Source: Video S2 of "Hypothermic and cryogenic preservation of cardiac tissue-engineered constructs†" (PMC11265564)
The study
The authors build constructs from human iPSC-derived cardiomyocytes (90%) and human fetal cardiac fibroblasts (10%) in a gelatin-collagen hydrogel, supported by a hexagonal mesh of melt-electrowritten polycaprolactone fibres. They store constructs for three days cold or frozen, rewarm them, and compare them with unpreserved controls.

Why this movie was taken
It belongs to the beating-rate recordings. If it is Video S2, the construct was cultured for 7 days, kept 3 days at 4 °C in HypoThermosol (HTS) solution, then rewarmed and cultured again (labelled D7+4, i.e. 4 days after rewarming). Single bright-field view, no fluorescent marker, filmed through a microscope with a GoPro camera on a warm plate at 37 °C. The hexagonal mesh was designed with 400 µm sides. Recordings are described as twenty seconds long; no clock or scale bar is shown.

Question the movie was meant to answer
Does the construct move after storage and rewarming, and if so, where, how often and how coordinated is the movement across the field?

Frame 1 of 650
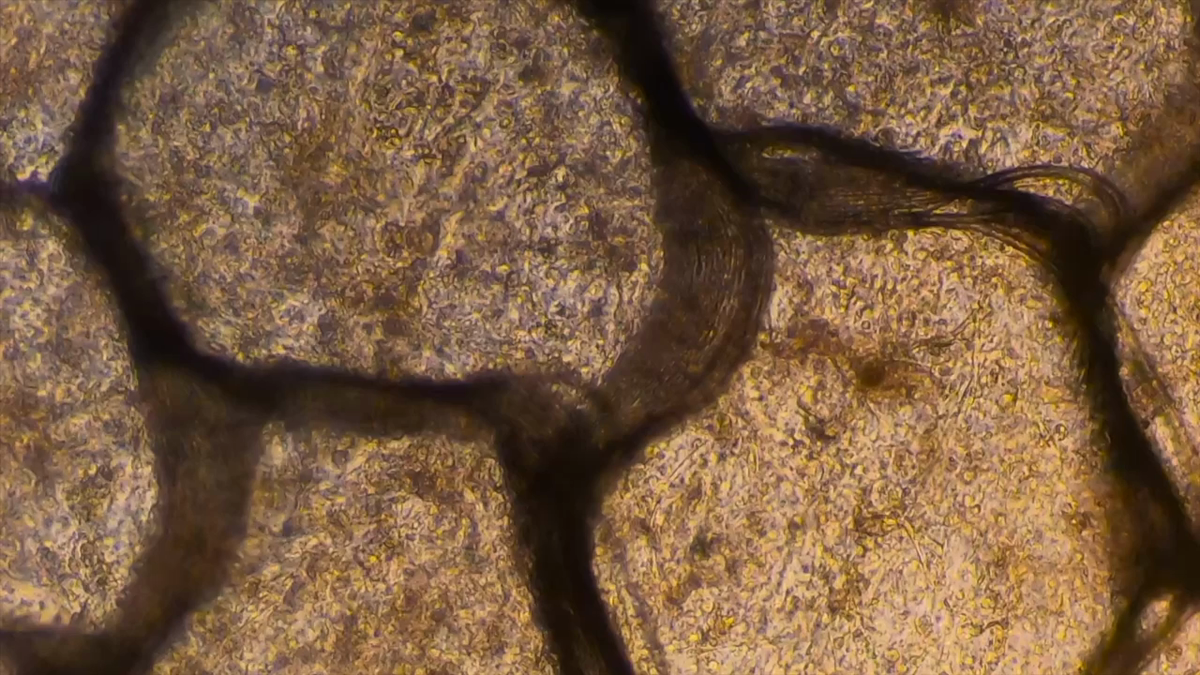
This cardiac construct is a sheet of human iPSC-derived cardiomyocytes with a minority of fetal fibroblasts, held in gelatin-collagen gel and braced by a mesh of polycaprolactone fibres. In tissue of this kind, a spontaneously firing cardiomyocyte depolarises its neighbours through gap junctions; calcium entry triggers release from the sarcoplasmic reticulum, myosin pulls on actin, and the cells shorten. Fibroblasts and collagen carry that force to the fibres, whose elastic recoil helps the tissue lengthen again. Cold storage slows ion pumps and ATP production and can disturb calcium handling and cell junctions. If this is the HTS-stored construct, the movie tests whether excitation, contraction and coupling work again four days after rewarming.

Tissue fills every pore in view, its densely packed, granular texture reaching the fibre walls without obvious gaps, so it has stayed in place. Some elongated profiles run between rounder ones, but without a label I cannot assign them to a cell type, nor judge viability. Several walls bow and their stacked fibres splay apart, perhaps through cell-driven compaction, though printing or handling could do the same. One still cannot separate rest from contraction; rhythmic displacement of the tissue and walls would reveal beating.

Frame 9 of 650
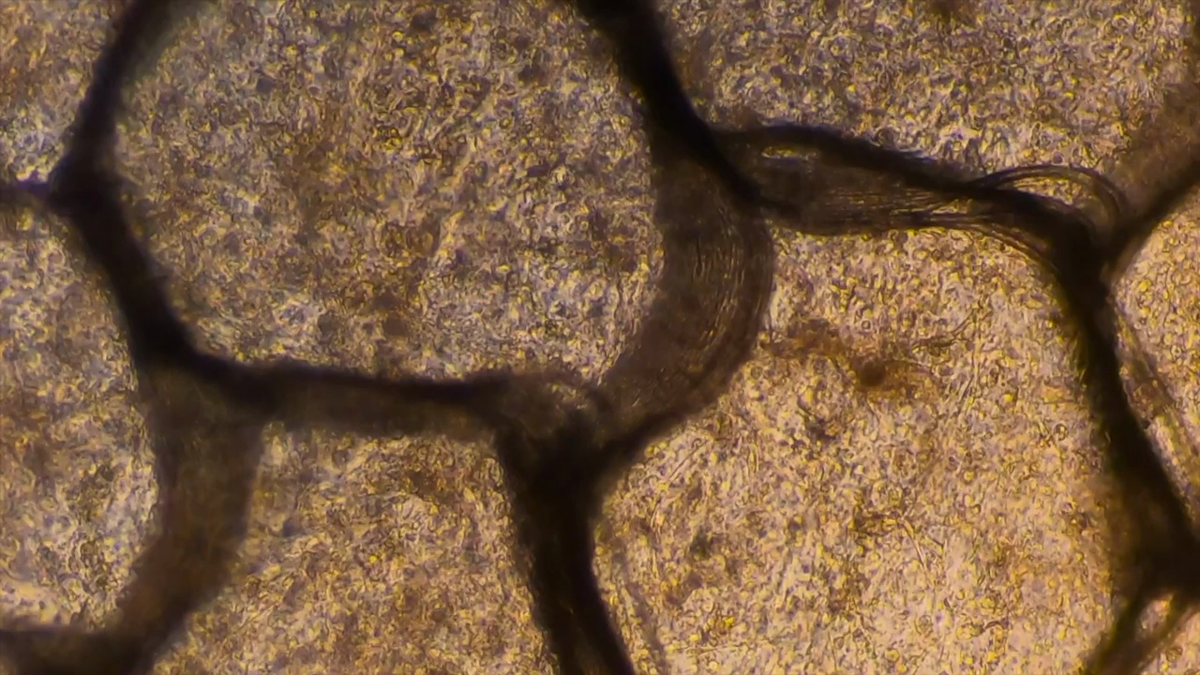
Cardiomyocytes along the lower edge of the large left-hand pore shorten together. Within about a quarter of a second, if the recording lasts roughly twenty seconds, they draw tissue toward the fibre junction where the curved wall begins. The moving strip runs for roughly a quarter of a millimetre if the mesh sides are near 400 µm, yet its tissue shifts by well under a micrometre. The rest of that pore, the pigmented spot and the other pores stay still, so this is local pulling rather than drift of the whole field.

A strip this long contains many cells, so their moving in step suggests that excitation spreads between them, probably through gap junctions. A few strong cells dragging passive neighbours through the gel could also contribute. The walls make no stroke that can be resolved; so small a group probably strains the soft gel without bending the stiffer fibres. The movement has not reversed yet, so the return stroke is still needed to call it a beat.

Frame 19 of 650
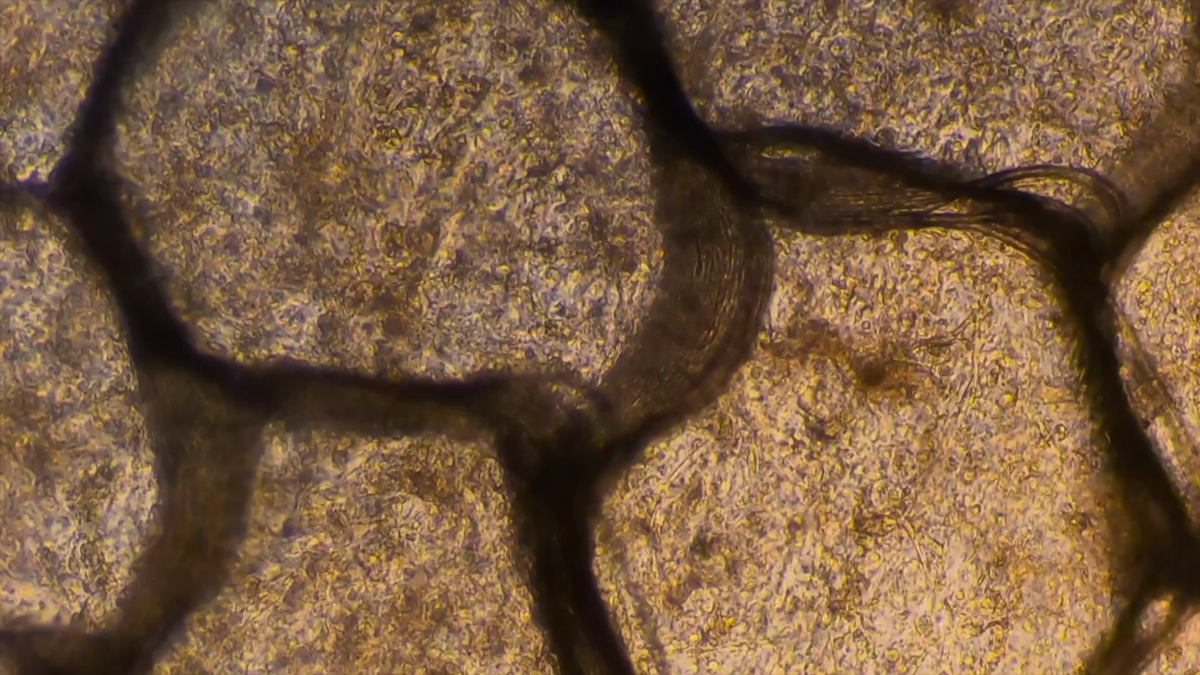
The cardiomyocytes along the lower edge of the large left-hand pore relax, and the tissue beside the junction slides back to its starting place within about 0.3 s, if the recording lasts twenty seconds. With its return stroke, the earlier shift now reads as a complete beat lasting roughly half a second.

That duration suits a twitch: in engineered tissue of hiPSC-derived cardiomyocytes and fibroblasts, contractions last about 0.4 s [PMC10828555]. Relaxation requires the cells to clear calcium from the cytosol, mainly into the sarcoplasmic reticulum and out through sodium-calcium exchange, so cross-bridges detach and the stretched gel pulls the cells long again. None of those steps is visible here, but the quick, full return argues against contracture in this patch.

The right-hand pore, with its pigmented spot, and the other pores make no such movement. This beat therefore stayed local; repetition will show whether the patch has its own rhythm.

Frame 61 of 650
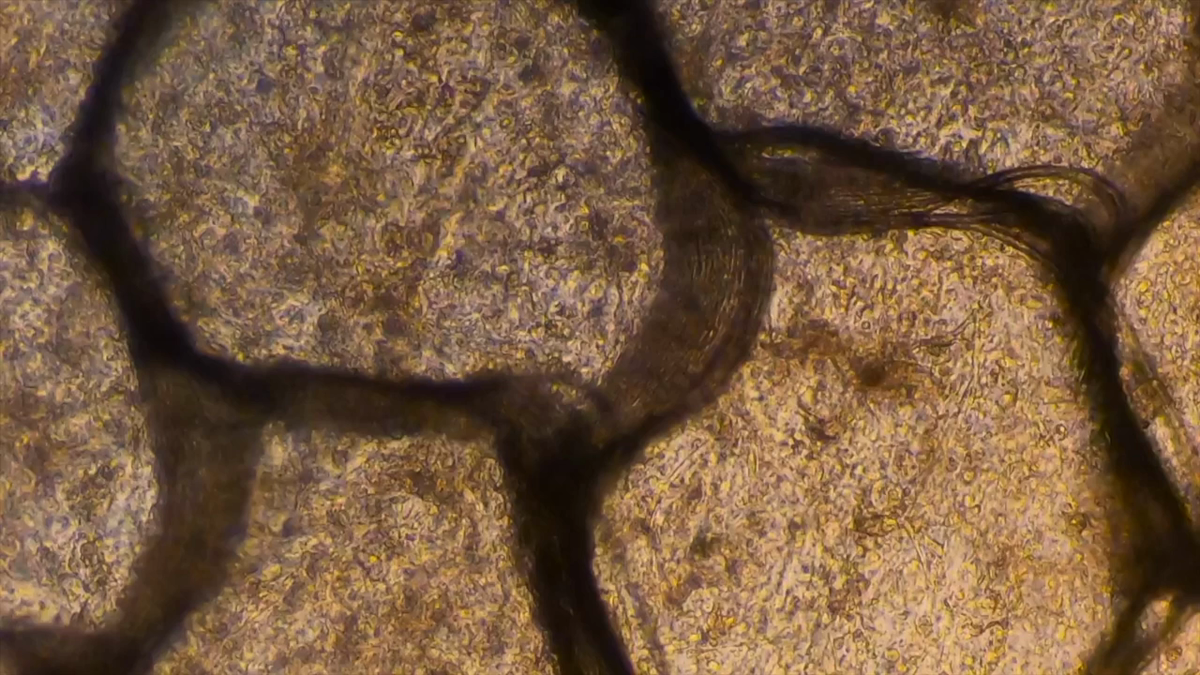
The patch beside the junction of the large left-hand pore beats again, contracting and relaxing in the same place about 1.2 s after its first beat if the recording lasts twenty seconds. Repetition makes this beating rather than a single shift. These cells probably contain or receive a pacemaker, because hiPSC-derived cardiomyocytes often carry pacemaker current and too little inward-rectifier current to stay at rest [PMC8235371].

Near the end of the interval a second group, in the pore above the splayed fibres, begins to pull. It starts after the first patch has relaxed, so the two groups are not driven by one wave of excitation. Weak coupling between pores, with fibres and gel separating the cells, would explain this; so would separate pacemakers.

The pigmented spot and fibre walls keep their places, since neither group is strong or large enough to move them visibly. Watching the walls alone would miss these contractions.

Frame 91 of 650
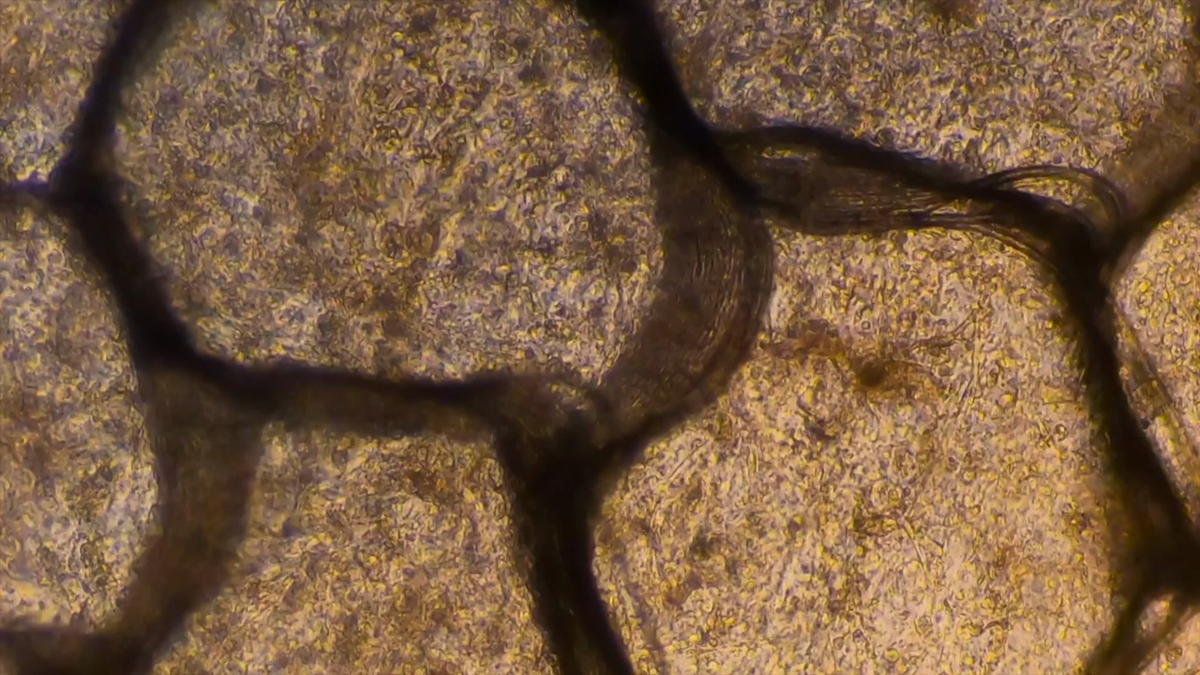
Three groups of cells now contract on their own schedules. The patch by the junction of the large left-hand pore gives another brief beat. The group in the pore above the splayed fibres stays shortened through the whole interval, about 0.9 s if the recording lasts twenty seconds. In the lower part of the right-hand pore, tissue around an elongated, forked profile twitches and relaxes within about 0.7 s.

The forked profile moves sharply while the cells around it barely shift, so it is probably a cardiomyocyte, or a cell attached to one. A fibroblast would not be expected to tighten and release this fast.

The held contraction looks unlike the quick beats. A long action potential, slow calcium removal, or several twitches fused by rapid firing could keep cross-bridges attached. The cells are therefore alive, excitable and able to shorten, at least in these spots, but excitation is not spreading across the field.

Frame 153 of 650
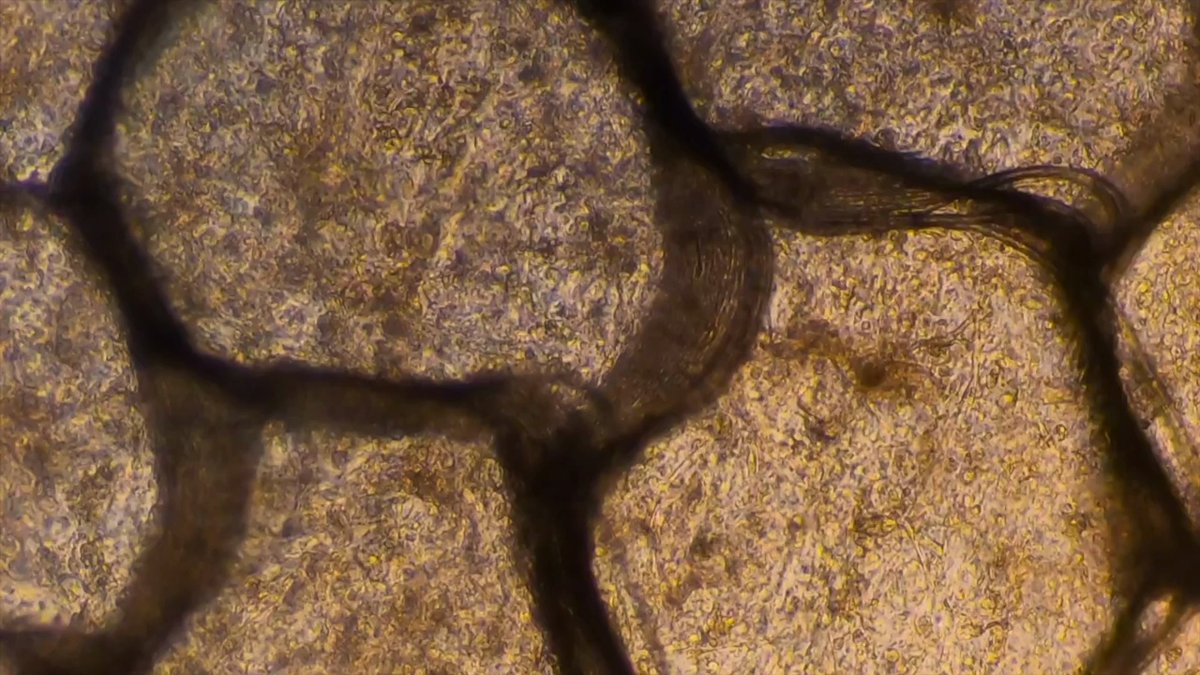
The group in the pore above the splayed fibres finally relaxes, after staying shortened for about 1.6 s if the recording lasts twenty seconds. A release confirms one long contraction rather than permanent contracture. The calcium that held it was cleared, though much later than in the junction patch, which fits two more brief beats into this interval.

Another group joins in the pore beneath the large left-hand pore, next to its thick side wall. It tightens for about 0.8 s and lets go, again without a matching movement in neighbouring pores.

Cell groups in one construct can differ this much if their action potentials, calcium stores or degree of maturity differ, and if too little current passes between them to even those differences out. Partial loss of gap junctions, passive fibroblasts between the groups, or thin spread of cardiomyocytes could each cause this. The whole field also jolts slightly for an instant; because every pore and wall moves together, this is vibration and not a beat.

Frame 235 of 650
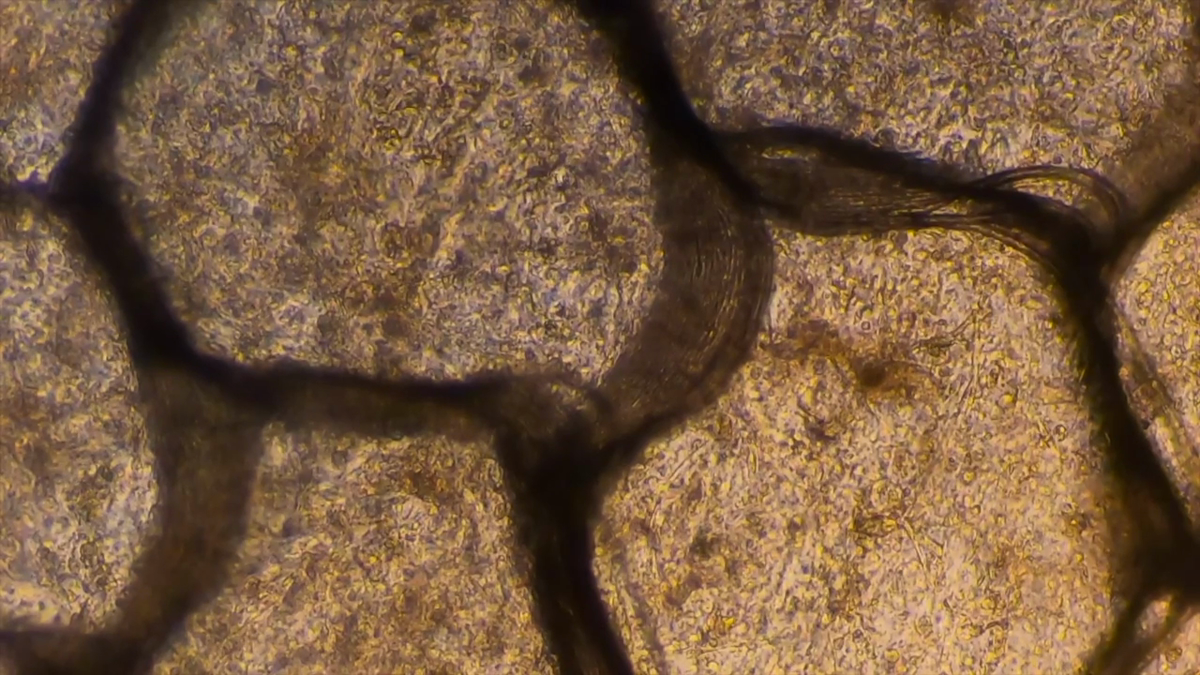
The patch beside the junction of the large left-hand pore keeps beating steadily, completing two further beats and beginning another over about 2.5 s, if the recording lasts twenty seconds. Its rate so far is close to one per second, a usual pace for spontaneous hiPSC-derived cardiomyocytes. Each beat covers the same strip and returns to the same rest position.

The other groups seen so far are quiet. Their long silence beside a regularly firing patch shows that its impulses do not recruit them: either current cannot reach them through the intervening cells, or it arrives too weakly to bring them to threshold. This favours poor coupling over a general failure of pacemaking or calcium release. Movement alone cannot tell whether those cells receive subthreshold current or none at all.

The pigmented spot and fibre walls remain still.

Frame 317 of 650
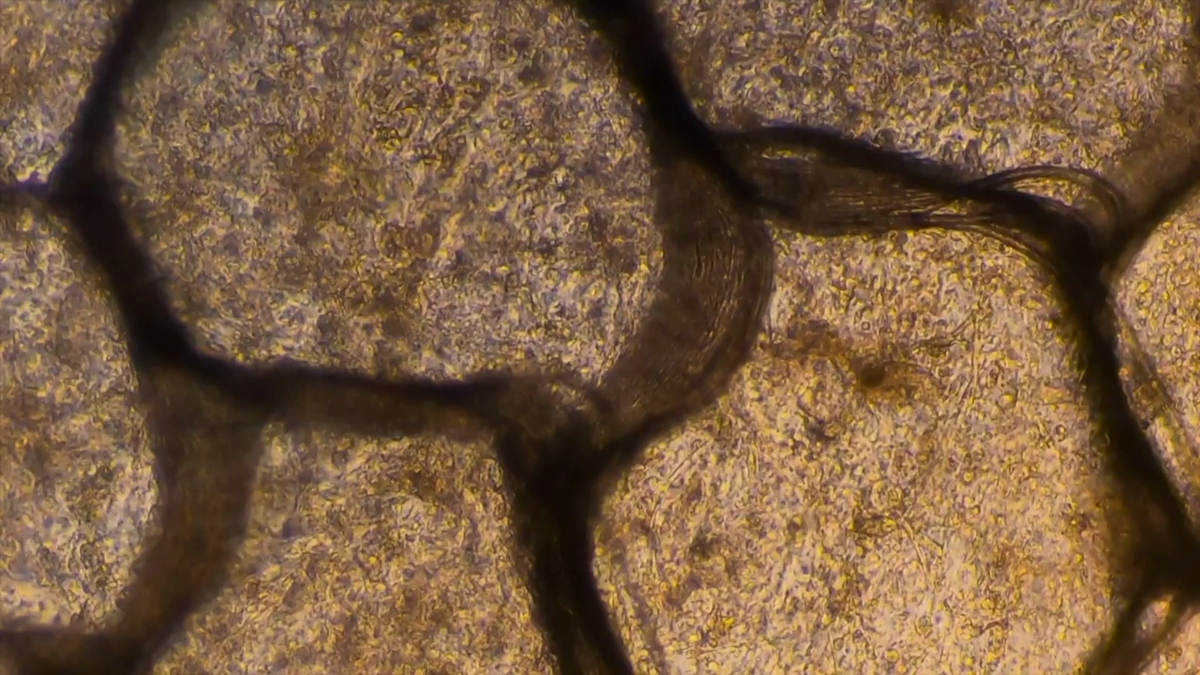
The junction patch of the large left-hand pore gives three more beats over about 2.5 s, if the recording lasts twenty seconds, while the group beside the thick wall of the pore beneath it contracts for a second time. That group's two beats lie more than 5 s apart, so it follows a rhythm far slower than its neighbour across the wall.

In the same lower pore, another small group tightens abruptly and is still holding as the interval ends, over a second later. It rises within a few tenths of a second, as an action potential triggering calcium release would produce, and then plateaus. Prolonged depolarisation or slow calcium removal would explain the plateau.

Two groups in one pore thus contract differently with no fibre wall between them. Fibre walls alone therefore cannot explain the lack of a shared rhythm; the tissue between these groups must conduct poorly, or the groups must be refractory when impulses arrive. A brief jolt of the whole field is vibration.

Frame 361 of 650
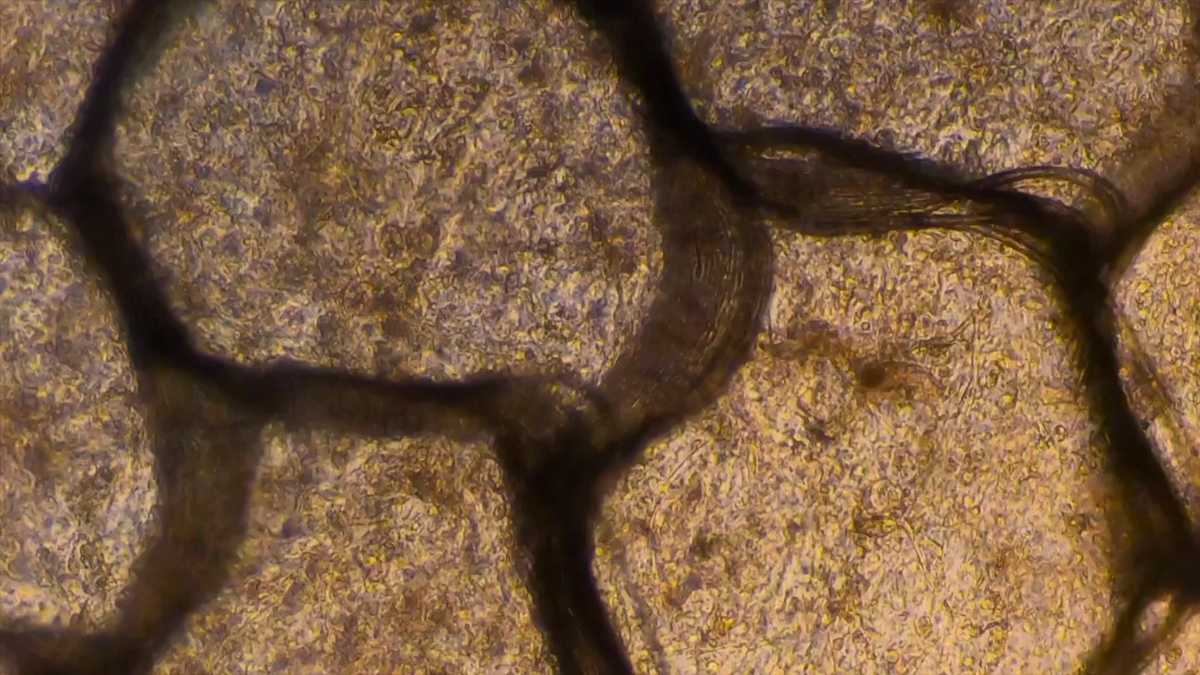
The small group in the pore beneath the large left-hand pore relaxes after holding for about 1.5 s, if the recording lasts twenty seconds, and its tissue slides back to where it started. Two separate groups have now held a contraction about this long and then recovered, so slow relaxation is probably a property of some cells here and not a single accident.

hiPSC-derived cardiomyocytes often have immature calcium handling, with slow reuptake, and their action potentials can be long when repolarising potassium currents are small. Cold injury could exaggerate either, but nothing in this movie measures calcium or voltage.

The junction patch meanwhile gives one normal, brief beat. It shortens and relaxes in about half a second, so the temperature and medium, shared by all the cells, cannot by themselves explain the slow contractions elsewhere.

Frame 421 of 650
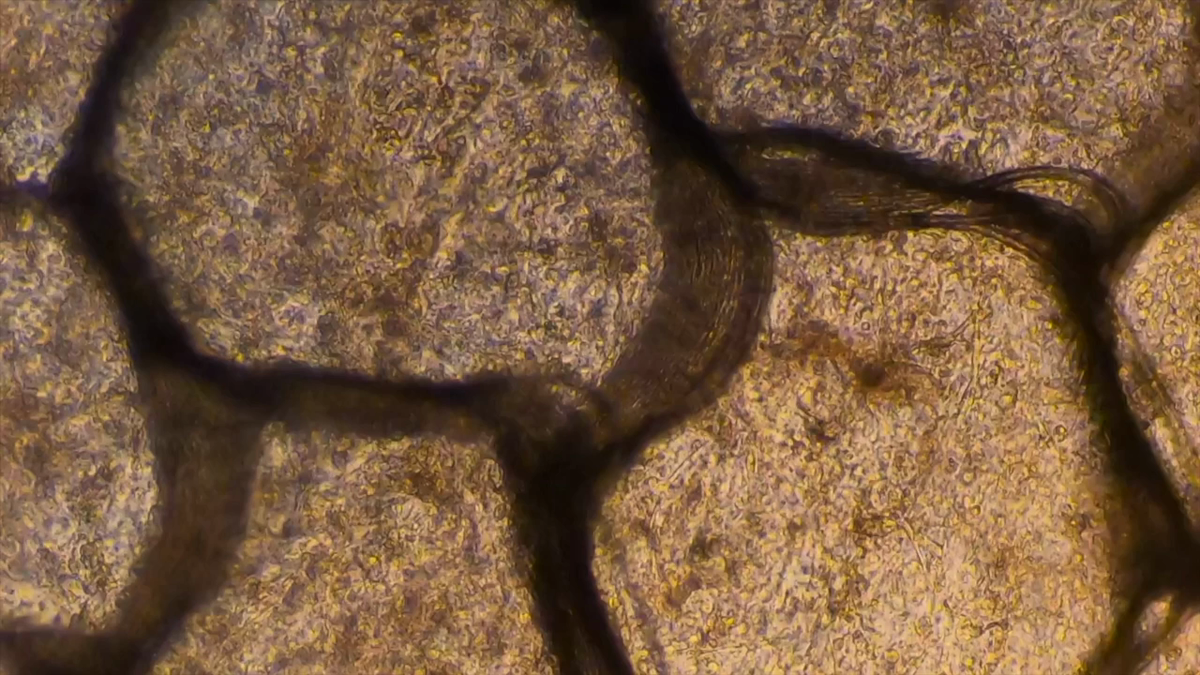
Contractions become more widespread, with several groups active within about 1.8 s if the recording lasts twenty seconds. The junction patch of the large left-hand pore beats twice. In the right-hand pore, the forked cell and its surroundings twitch for a second time. Almost at once a chain of elongated cells nearer the junction pulls hard, making the largest movement so far, and only gradually lets go. The group by the thick wall of the lower pore contracts again too.

The forked cell starts slightly before the chain, so an impulse may have passed between them, or the first pull may have stretched the second group into firing. Chance overlap is equally possible: the forked cell's first twitch did not recruit the chain.

The pigmented spot and walls stay still amid this activity. They lie outside the moving groups, which makes them poor guides to whether the tissue is alive.

